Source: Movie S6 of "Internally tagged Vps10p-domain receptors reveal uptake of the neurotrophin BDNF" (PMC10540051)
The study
The authors insert a fluorescent protein inside each Vps10p-domain receptor (Sortilin, SorLA, SorCS1, SorCS2, SorCS3), rather than at an end, and test where the tagged receptors go in cells and how they behave.

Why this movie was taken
It is one of a series pairing each tagged receptor with the same endosome marker. A COS7 cell was transfected with SorCS1b-tdTomato (magenta; SorCS1b is one splice variant of SorCS1, tagged between its extracellular part and transmembrane domain) and GFP-Rab5 (green; early endosomes). Live confocal imaging at 37 °C. After a title card there are four panels: top left GFP-Rab5 alone in grey, top right SorCS1b-tdTomato alone in grey, bottom left merge with a box, bottom right the enlarged box. Overlap would appear white. Scale bar 10 µm (merge panel). The caption gives recording at 4.39 fps and playback at 2 fps; the title card says 1 movie second is 2.195 s. These do not agree, so the real frame interval is unsure. No clock is printed.

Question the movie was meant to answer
How are SorCS1b and Rab5 signals distributed over time, and do they move together or separately?

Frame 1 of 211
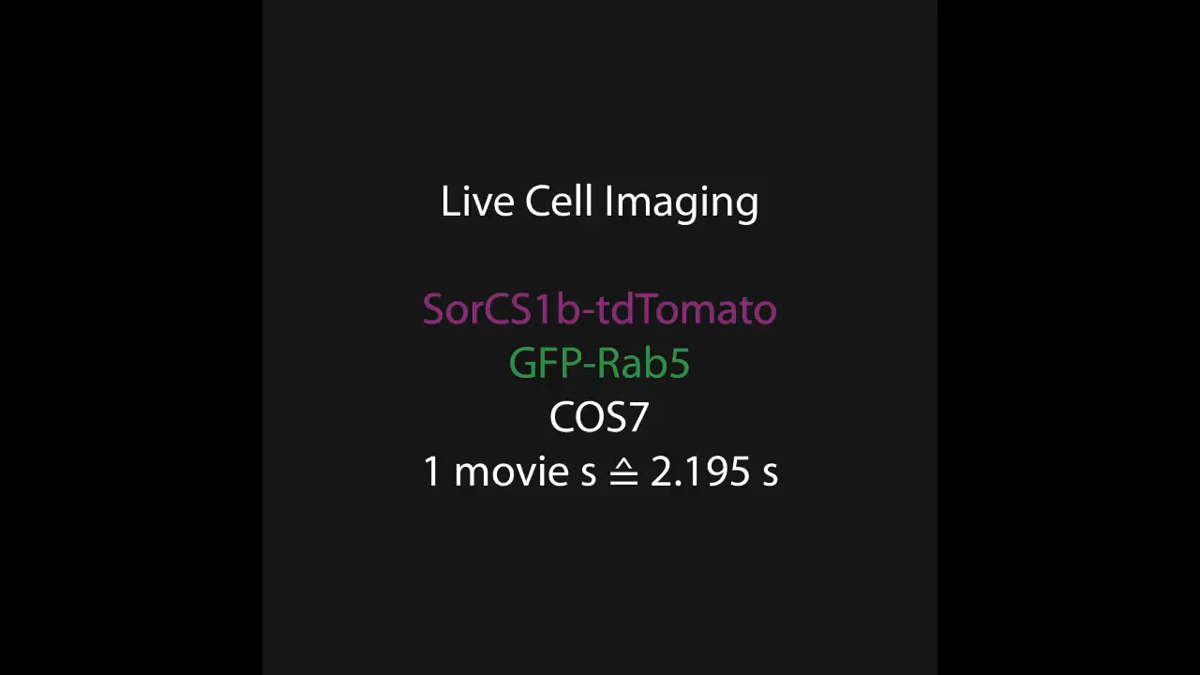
The system is the sorting machinery of a COS7 cell, a fibroblast-like monkey kidney line, that makes two introduced proteins. SorCS1b is a single-pass Vps10p-domain receptor: it enters the ER, matures through the Golgi, and can travel to the plasma membrane or into endosomes. Its short cytoplasmic tail carries the sorting signals, and the tail is what differs between SorCS1 splice variants. In other work, SorCS1b stays largely at the cell surface and internalises poorly compared with some other variants. Here tdTomato sits on the lumenal or extracellular side of the membrane, leaving that tail free for adaptors.

Rab5 is a small GTPase. In its GTP-bound form it sits on early endosomes and recruits effectors that drive tethering, fusion and PI3P production; a GDP-bound pool is held in the cytosol. Overexpressed GFP-Rab5 can enlarge endosomes, which should be remembered when judging their size.

The experiment asks whether the receptor rides on Rab5 endosomes or on separate carriers. Shared movement over time would be stronger evidence than a single overlap, because neighbouring vesicles can coincide below the resolution limit.

This frame is only the title card, so no cell is visible and the receptor's state cannot yet be judged.

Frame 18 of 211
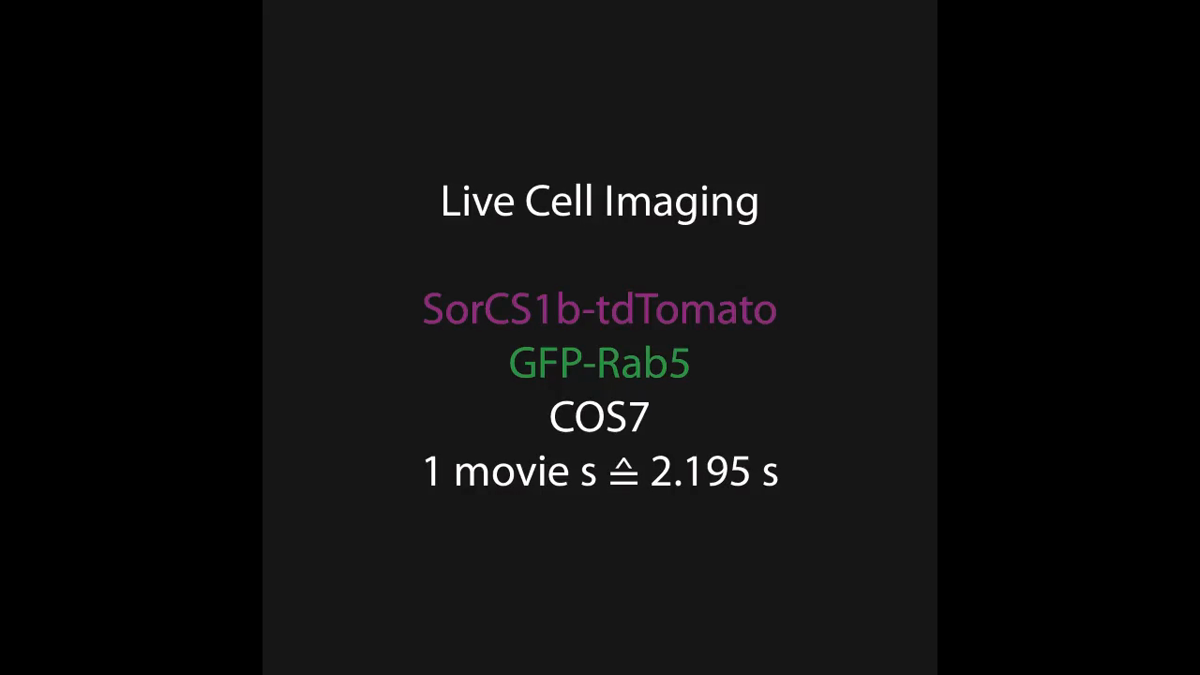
The COS7 cell has not come into view: the title card is still showing, so this interval says nothing about where SorCS1b or Rab5 sits or whether they travel together, and no biological time should be counted from it.

What the card does offer is a timescale, one movie second for about 2.2 s of cell life, though it conflicts with the caption. That matters for reading the motion to come. In other cells, motor-driven endosomes typically run at around a micrometre per second along microtubules, while tethered or actin-confined ones barely shift over several seconds. Such a difference should survive the uncertainty in frame interval, but exact speeds would not. Whether the receptor and Rab5 share a path does not depend on the clock at all, provided the two channels are recorded nearly simultaneously; a delay between them could make a fast shared carrier look like two separate ones.

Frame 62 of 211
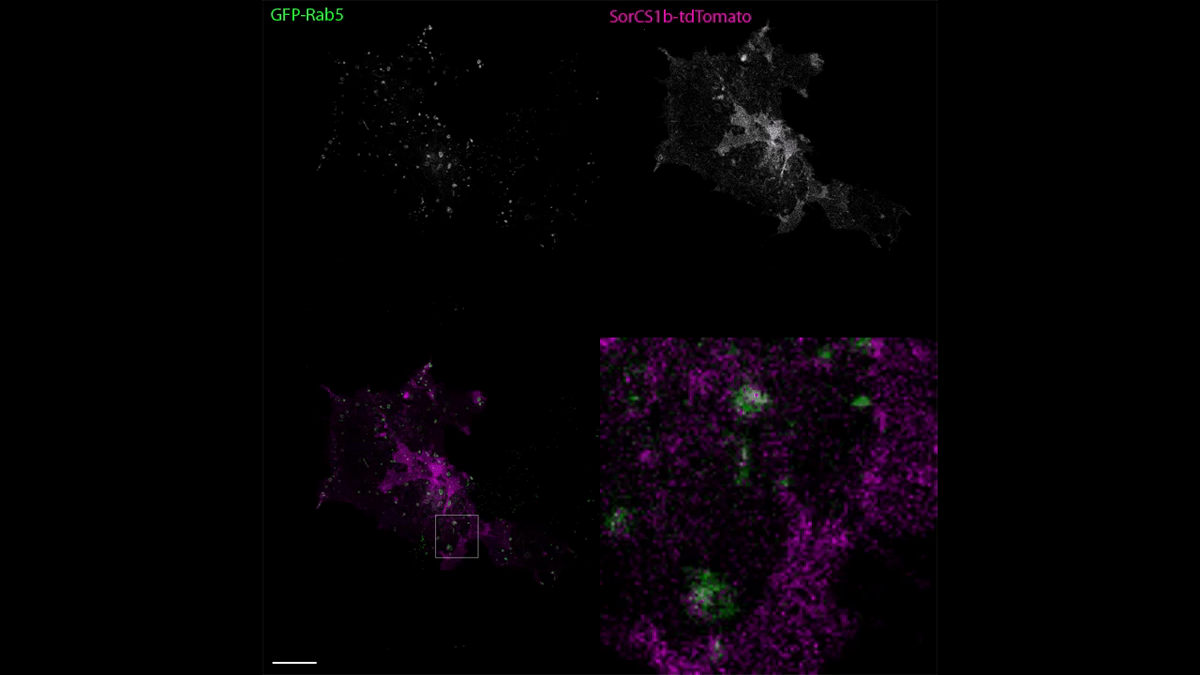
The COS7 cell is now in view, and it holds most of its SorCS1b in a broad membrane pool, with Rab5 on scattered early endosomes. The receptor fills the cell's outline out to its edges and pointed tips, as expected for plasma membrane and in line with the slow internalisation known for this variant. The brighter, sharp-edged central sheet is probably folded or overlapping surface membrane, though ER or Golgi receptor may contribute.

Some endosomes do carry receptor. In the enlarged region, two large Rab5 bodies, each about 1 µm across, and a slender one between them overlap SorCS1b, while a small one nearby shows almost none. The overlap is patchy, perhaps because cargo lies in subdomains or the lumen, but receptor in membrane above or below could add to it. Overexpressed Rab5 may have enlarged these bodies.

Faint Rab5 spots beyond the receptor's outline probably belong to a neighbour lacking detectable SorCS1b. Co-movement cannot yet be judged.

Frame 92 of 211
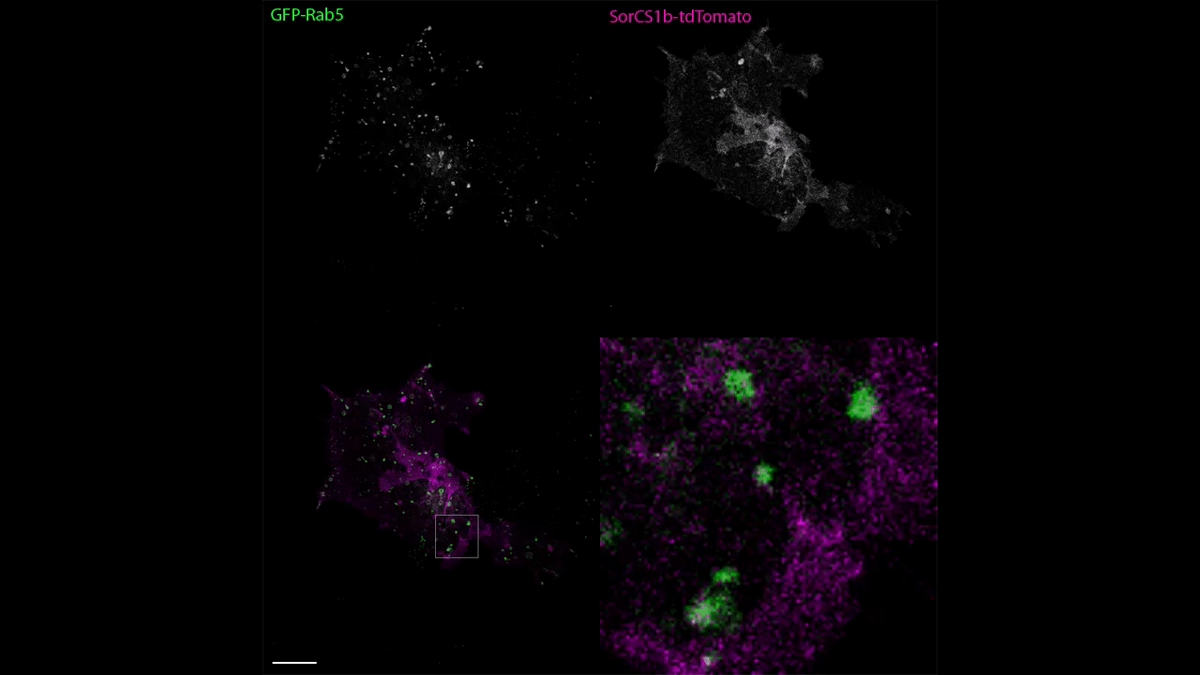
The cell's Rab5 endosomes are being repositioned and remodelled while its main SorCS1b pool largely keeps its layout. The exception is the free edge of the receptor-rich lobe, which pushes outward by about 0.9 µm, as a ruffle or small protrusion would. In the enlarged region a round Rab5 body settles just off the lobe's tip as the slender one disappears, perhaps the same endosome rounding up, and a second, smaller body comes to lie against the large lower one. This could be docking before Rab5-driven fusion or a piece splitting off, but the two have not visibly merged. The endosome beside the receptor-rich edge grows larger and brighter, by fusion, Rab5 recruitment or moving into focus. Its gain far exceeds the roughly 30% rise in Rab5 signal across the whole cell, which is probably a focus change.

The upper body stays within about half a micrometre of its start. Its receptor signal falls relative to the surroundings, from about 2.2 to 1.7 times, so overlap varies in strength without being lost; the lower, small central and edge bodies also hold receptor above their surroundings. Elsewhere, bright SorCS1b bodies persist in the upper cell with little matching Rab5, probably a separate compartment. Long-range co-movement is not evident yet.

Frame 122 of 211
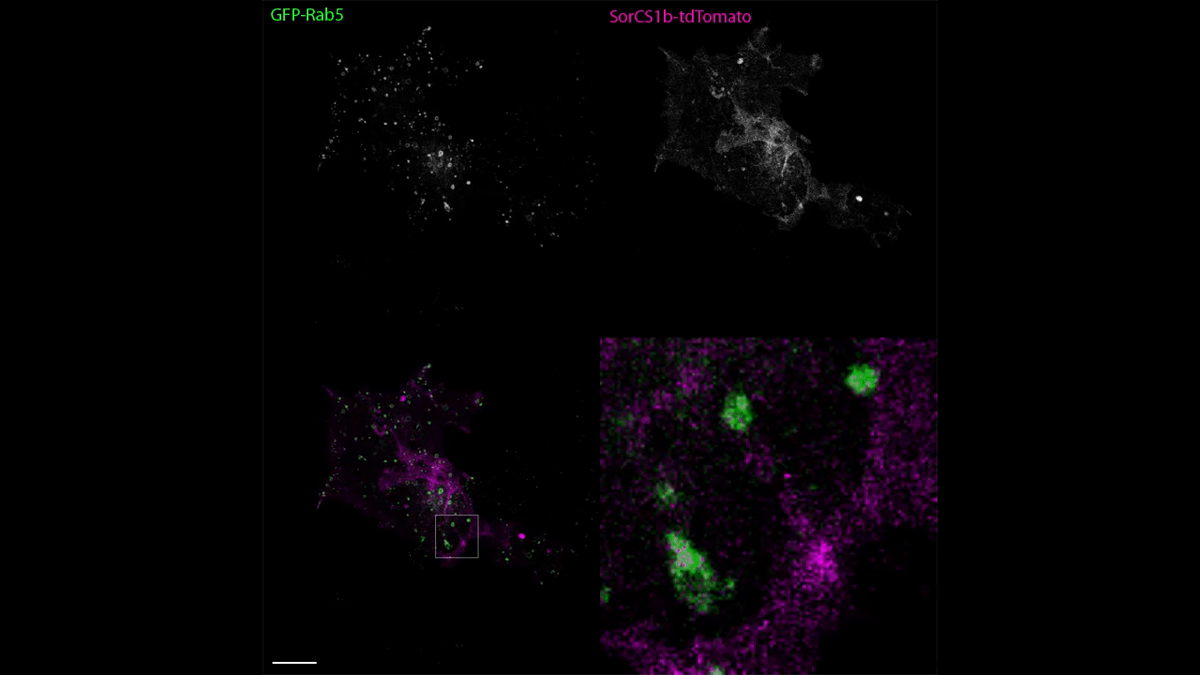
Rab5 endosomes are regrouping next to the receptor-rich edge. The pair in contact earlier gives way to separate bodies, then to one tapered Rab5 structure about 2.5 µm long. This may be clustering, fusion or tubulation, since individual membranes are not resolved; the earlier contact therefore need not have been committed docking. The two large upper endosomes each shift about 0.7–0.8 µm in opposite directions, so they are moving independently rather than drifting with the cell.

SorCS1b does not follow these moves as a whole. It does, however, form a distinct spot in the upper half of the elongated structure, several times brighter than its surroundings and probably internalised receptor, while the large upper endosomes hold about twice the surrounding level. The lobe's free edge, which had pushed outward, withdraws by about 0.6 µm, and receptor gathers there into a lasting bright patch about 1 µm across, without matching Rab5. Folding or thickening of the withdrawing membrane is the likeliest cause, though a receptor-rich body beneath it would look similar.

A very bright SorCS1b body also appears in the cell's narrow extension without clear Rab5. It is probably a separate carrier or compartment that moved in or came into focus, as new synthesis would be too slow.

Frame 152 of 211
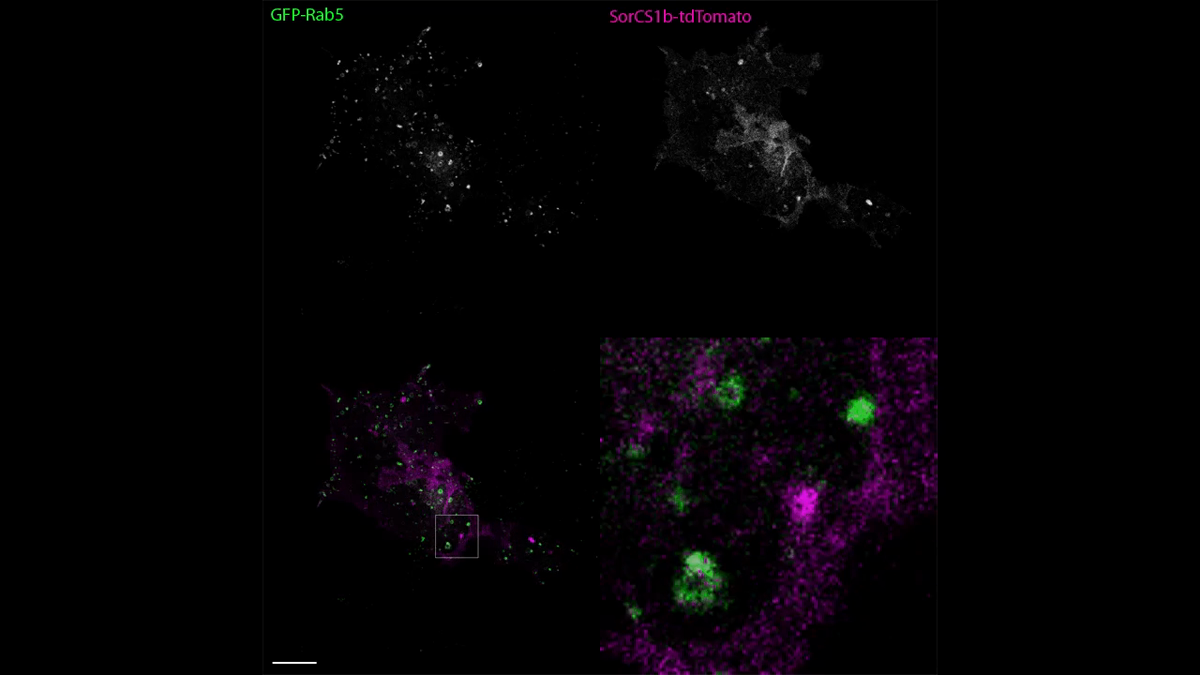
The receptor and Rab5 are moving largely on separate carriers. The bright SorCS1b patch at the edge of the sheet condenses and shifts about 1.7 µm inward, ending as a compact body about 1 µm across with at most a trace of Rab5 at its rim. I read it earlier as thickened membrane; a receptor-rich carrier now seems likelier, though a collapsing ruffle would look similar and internalisation is not shown. The bright SorCS1b body in the narrow extension advances steadily by about 2.5 µm toward the tip, without a Rab5 partner. Both could be post-Golgi, recycling or late endosomal carriers, which Rab5 cannot distinguish.

The tapered Rab5 structure first resolves into small bodies above a large, ring-like endosome, then compacts to a single cap against it. This favours clustering or docking over tubulation; fusion remains unproven. Pale receptor overlap stays with the upper bodies throughout, the best sign so far that a minor receptor pool travels with Rab5.

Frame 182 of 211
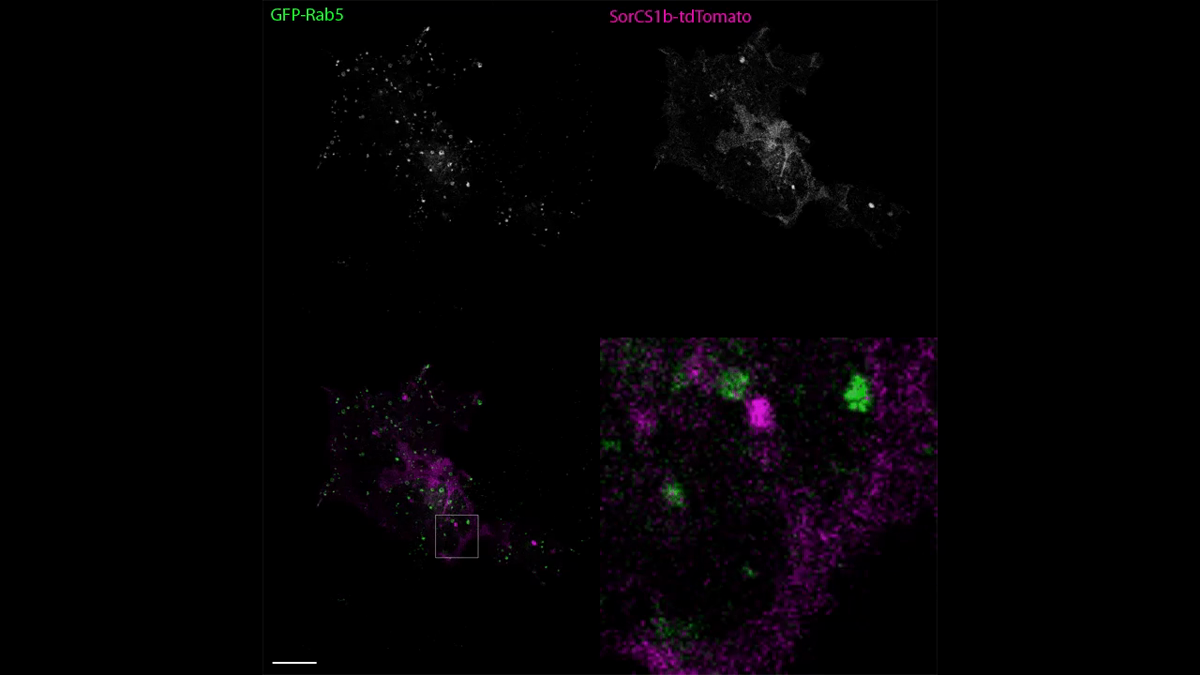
The bright SorCS1b body now behaves like a mobile carrier: it leaves the receptor-rich edge and travels about 3 µm inward without losing its compact form, which weakens the ruffle explanation. It covers about 2.3 µm in the first half of the interval and 1 µm in the second, stopping beside a Rab5 ring that shifted far less. That suggests motor-driven travel along a microtubule, then slowing or tethering. If the title card's timescale is right the faster step is about 2 µm/s, close to the 1–2 µm/s of the longest early-endosome runs in other cells (PMC3167862). The two touch but do not blend, so contact is shown while docking or cargo transfer is not. The body in the extension advances about 1 µm and then stops.

The large Rab5 endosome shifts about 1 µm toward the cell edge, loses its cap and fades to a remnant. Leaving the focal plane is the likeliest cause; Rab5 loss during maturation, usually a matter of minutes in other cells, is possible. Its receptor fades with it, so that shared pool can no longer be followed. The small central Rab5 body, in contrast, keeps receptor at two to three times the surrounding level throughout, so receptor on Rab5 endosomes has not been lost in general.

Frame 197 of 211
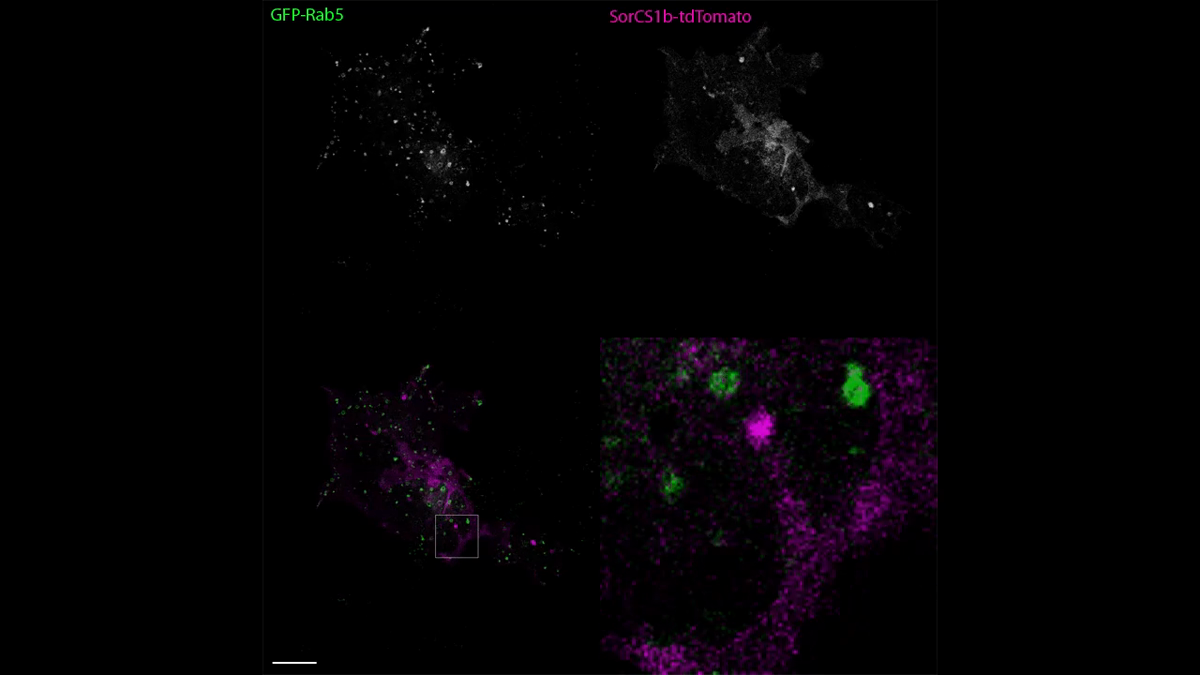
The SorCS1b body parts from the Rab5 ring without visibly merging, so their contact was transient and gives no evidence of fusion. The receptor body backs off about 0.5 µm toward the cell edge while the ring shifts slightly the other way, opening a clear gap. Each keeps its own marker, with no obvious receptor gained by the ring. They may simply have passed close together, or been briefly tethered; a small transfer of cargo would escape detection. The carrier has only this small backward step left, and the one in the narrow extension stays put, consistent with motor-driven runs broken by pauses.

The bright Rab5 endosome near the receptor-rich edge gains a smaller lobe, either a vesicle docking or a piece budding off, with little receptor in it. Receptor on the small Rab5 body away from the edge weakens but remains about twice its surroundings. Across the whole cell about a third of Rab5 bodies hold receptor clearly above the nearby membrane, too many for chance overlap, so a subset of early endosomes probably contains SorCS1b. Most receptor stays in the broad membrane pool, which brightens locally at the edge, probably by folding or a focus change.

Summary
SorCS1b cycles between the secretory pathway, cell surface and endosomes, and prefers the surface compared with other SorCS1 variants (PMC9880023); Rab5-GTP organises early-endosome tethering and fusion. After the title card (frames 1–61) the movie holds only ten images, each shown for 15 frames, so every move is seen as a jump between images. The interval is about 1.1 s by the card and 0.23 s by the caption. The card's number equals recording rate divided by playback rate, so it may be a slow-down factor; yet the caption's rate would make the fastest carrier run at about 10 µm/s, above the roughly 8 µm/s peaks reported for early endosomes (PMC3167862), whereas the card gives about 2 µm/s.

At frame 62, SorCS1b fills the cell outline and a brighter central sheet, probably mostly plasma membrane, while Rab5 marks scattered bodies and rings. By frame 92 these endosomes are moving and regrouping. At frame 122 a tapered Rab5 structure forms, with receptor in its upper half; by 152 it is a ring-like endosome with a cap, and by 197 it has almost vanished, perhaps out of focus.

Meanwhile a receptor-rich lobe pushes out (92) and withdraws, and a bright patch in it (107–122) appears to condense into a compact carrier (152). It moves inward, touches a Rab5 ring (182) and separates (197), about 4.5 µm from its start. A second bright body advances along the extension, then stops. SorCS1b dims by nearly 40% overall, probably bleaching.

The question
Largely answered for this cell: the signals are mostly separate, with a real shared subset. Most SorCS1b remains in a broad membrane pool, whereas Rab5 is punctate, and the two brightest mobile receptor bodies travel without a Rab5 partner (122–197). Yet about 32% of Rab5 bodies hold receptor clearly above the membrane around them, against 5% when the receptor image is displaced. Rab5 spots in a neighbour lacking receptor show none, which argues against bleed-through, although those spots are dimmer. By the same measure about 87% of Rab5 bodies are positive in the companion movies of SorCS1c-α and Sortilin, so SorCS1b shares far less.

Co-movement is weaker evidence. Receptor persists between images on 69% of positive Rab5 bodies that stay put, against 17% gaining it. Among 16 positive bodies that moved 0.6 µm or more, half stayed positive, and their receptor excess was larger at the new place than where they had been. So short shared moves are likely; no long shared run was seen. One cell, one focal plane and sparse images limit this.

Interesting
First, compact SorCS1b bodies move in opposite senses: one inward (122–182), one toward the extension tip (122–167). They may be recycling, post-Golgi or late endosomal carriers, or lysosomes retaining protease-resistant tdTomato. Their movement is clear; their identity is unknown. Rab11, Rab7, LAMP1 and Golgi markers, surface pulse-labelling and nocodazole would help.

Second, the inward carrier touches a Rab5 ring and leaves (182–197). This could be brief tethering or chance passage; I am confident of apparent contact, not of interaction. Fast volumetric imaging, contact durations compared with randomised tracks, and labelled cargo would test it.

Third, the large Rab5 endosome gains a receptor-bearing cap, then loses most of its signal (122–197). This could be fusion and Rab5 loss during maturation, but focal drift is at least as likely. Volumetric imaging with Rab7 and a PI3P probe, at near-endogenous Rab5 levels, would distinguish these.

